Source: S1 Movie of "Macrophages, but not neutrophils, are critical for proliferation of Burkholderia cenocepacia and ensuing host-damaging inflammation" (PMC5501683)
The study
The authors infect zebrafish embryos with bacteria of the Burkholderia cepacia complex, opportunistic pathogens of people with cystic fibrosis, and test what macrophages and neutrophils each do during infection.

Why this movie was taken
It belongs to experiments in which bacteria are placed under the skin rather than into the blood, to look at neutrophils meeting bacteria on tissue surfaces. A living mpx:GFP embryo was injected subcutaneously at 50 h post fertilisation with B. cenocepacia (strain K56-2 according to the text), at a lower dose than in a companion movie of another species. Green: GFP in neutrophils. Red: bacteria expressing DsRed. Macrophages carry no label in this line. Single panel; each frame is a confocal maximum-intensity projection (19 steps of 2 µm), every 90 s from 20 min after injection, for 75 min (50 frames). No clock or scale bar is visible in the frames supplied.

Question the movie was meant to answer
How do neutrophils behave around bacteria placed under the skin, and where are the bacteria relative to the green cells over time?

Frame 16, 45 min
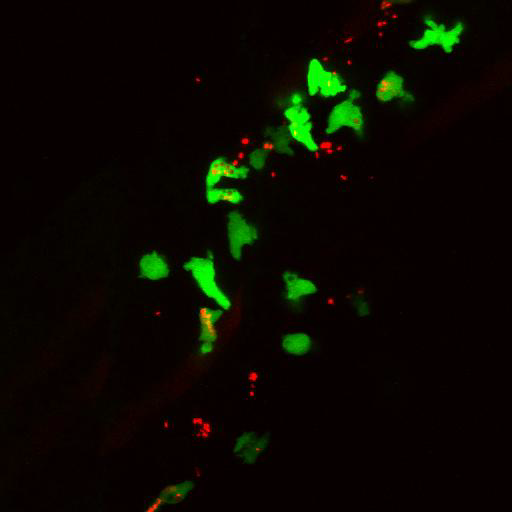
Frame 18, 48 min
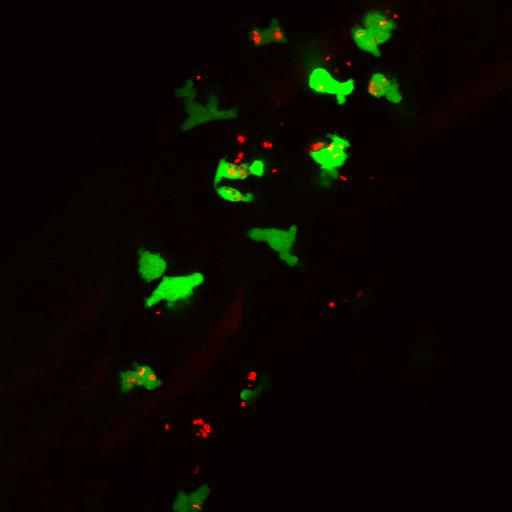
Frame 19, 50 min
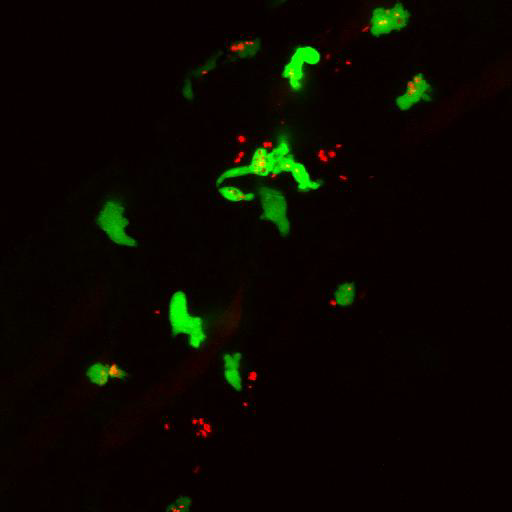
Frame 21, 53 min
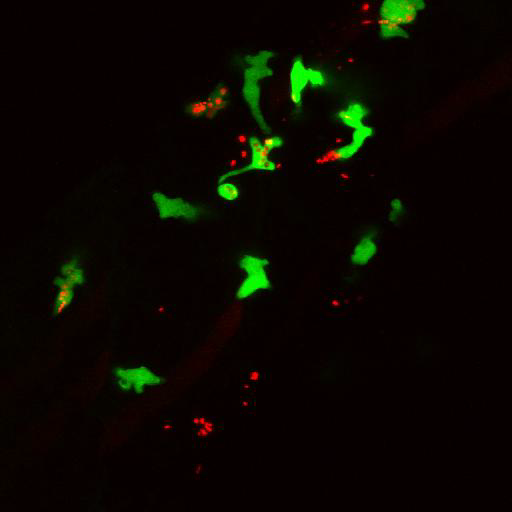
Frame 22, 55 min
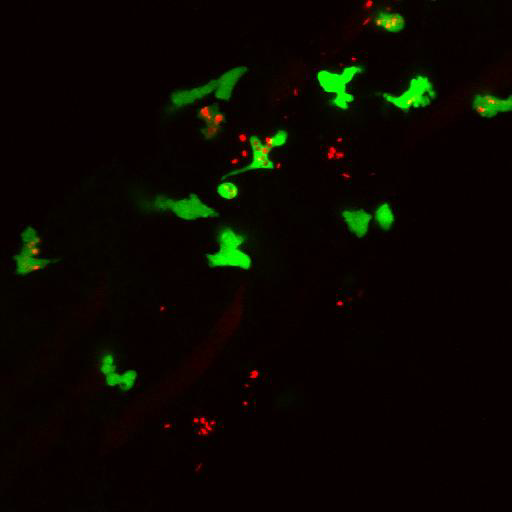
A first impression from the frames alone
A loaded neutrophil splits into two bacteria-containing parts; the smaller part rounds up, stays tethered for over 30 min, then separates. Frames: one continuous GFP body constricts at 45-48 min. The main part advances while the smaller part stays behind, joined by a thin tail. The smaller part becomes a sphere with DsRed inside it (52-78 min). The tail is present at 85 min and no longer visible by 88 min, and both parts keep GFP and bacteria. Established: migrating neutrophils can leave tail fragments. Inference: a failed rear retraction, anchored by bacteria, produced a GFP-retaining fragment that carries live or dead bacteria. Shedding infected cytoplasm could confine bacteria or give them a shelter without a motile host. The background does not mention this. Two neutrophils stuck together remain possible.

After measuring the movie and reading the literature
Bacteria-loaded neutrophil appears to pull apart in two
In one event in one living zebrafish embryo, what looks like a single neutrophil full of Burkholderia pulls apart into a larger part and a small round bacteria-carrying piece, joined for about half an hour by a thin thread that then disappears; without a nuclear marker, two cells parting is still possible.

No nuclear or membrane label exists in this movie and the z-planes are not available, so whether one cell divided or two parted cannot be settled. There is one event, in one of two movies.

A bright neutrophil already packed with Burkholderia crawls up the field as one object, changing between rod, star and branched shapes, with steady area and brightness from frame 6 to frame 16. At frame 15 it is still continuous, with red-filled vacuoles in its arms. Over frames 16-18 the middle narrows. The upper part moves about 36 pixels to a patch of extracellular bacteria and stays there; the lower part remains and rounds into a small sphere with red inside. A thread joins them until frame 40; from frame 41 its brightness is near background. That is about 33 minutes at the stated interval. Both parts keep GFP and red signal to the end. The first reader's observation is confirmed, with small timing differences.

For one cell: continuous GFP, coherent travel, a long thread, a larger part the size of an ordinary neutrophil, and a sphere among the smallest objects. Rounded neutrophils in the companion movie have more than three times its projected area. Against: the parent is large, its summed GFP rises by about a quarter between frames 4 and 5, where the tracking link is a long jump, and the sphere later shows a bright lobe that could be a nucleus. I put splitting of one cell at about 70% and two adherent cells at about 22%.

The first reader missed two things. At frames 37-39 the thread thickens while the sphere becomes lobed and vacuolated; flow is possible, but the GFP gain and loss do not balance and flattening would look the same. In the last three frames another neutrophil lies against or over the piece.

The cause, anchoring by bacteria, the state of the nucleus, and any shelter or confinement of bacteria are untested. The event differs from the explosive ejection in S2 and Fig 5, because GFP is not lost. S2 has one ambiguous elongated body leaving a chain and no tethered sphere.

The passages and figures read (Figs 5, 6, 7, S5, S6) do not report it. The nearest paper opened shows tethered transfer of spores from zebrafish neutrophils to macrophages; ejected balloons, uropod failure and anuclear neutrophils are also known. What remains is one example of slow, non-lytic separation of a bacteria-loaded piece, worth a nuclear reporter.

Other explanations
1. Two adherent neutrophils that travelled together and separated, one rounding up (about 22%). For: large parent, GFP rise at frame 4-5, dumb-bell shapes at frames 5 and 8, nucleus-like lobe in the satellite. Against: coherent movement and continuous GFP, small satellite, long thread.
2. Variant inside the main explanation: the satellite holds the nucleus or a nuclear lobe and the larger part is the cytoplast, or the reverse. Not testable without a nuclear marker.
3. NETosis-like rupture as in S2 and Fig 5 (about 3%). Against: no diffuse GFP burst and GFP kept to the end, unlike S2, where bacteria are left without GFP.
4. Neutrophil-to-macrophage tethered transfer (about 3%). Against: satellite as bright as the neutrophil and no recipient seen; but macrophages are unlabelled.
5. Projection overlap or movie artefact (about 2%). Against: same geometry in 20 or more frames, following tissue drift.

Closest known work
Nearest: PMC6746390 (opened, passages): zebrafish neutrophils hand conidia in membrane-lined phagosomes to macrophages through drawn-out tethers; its discussion cites earlier transfer of cytoplasmic fragments from living neutrophils. Same: living loaded neutrophil, tether, cargo leaving with neutrophil material. Differs: fungal spores, macrophage recipient, no lasting free GFP body. Left as new here: one case of a bacteria-loaded, GFP-retaining body that separates slowly without a seen recipient.
PMC8298094 (opened, passages): zebrafish neutrophils stretch, bud and violently release cytoplasmic balloons that lose GFP and take up propidium iodide. Differs: wound swarm, fast, larger than a cell, DNA-containing, no bacteria.
PMC9630475 (opened, passages): H. pylori-infected human neutrophils fail to retract the uropod and trap nuclear lobes at the rear. Differs: in vitro; no detached piece in the passages read.
PMC10431918 (opened, one passage): CD31-deficient neutrophils have elongated uropods; no infected fragment there.
PMC13419584 (preprint, opened, passages): motile anuclear neutrophil cytoplasts in mouse lung that associate with bacteria more often. Differs: formation by fission at a tissue infection site not shown in the passages read.
PMC13105093: search abstract only (cytoplasts after vital NETosis).

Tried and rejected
Nuclear identification from GFP texture: other dim neutrophils also have uneven bright regions, so the satellite's bright lobe is not diagnostic. First small-body tracker missed the known satellite, so its null was discarded; the relaxed version recovers it in S1 for frames 20-28. Summed GFP as mass balance rejected: maximum projection, saturation, and gains that do not match losses. Automated tracking of the larger part merges with touching cells (frames 19, 26, 41-42), and takes the satellite at frame 20; not used. The S2 candidate was not counted as a repeat. No swelling or bacterial growth claim: area rises after frame 36 but red does not.

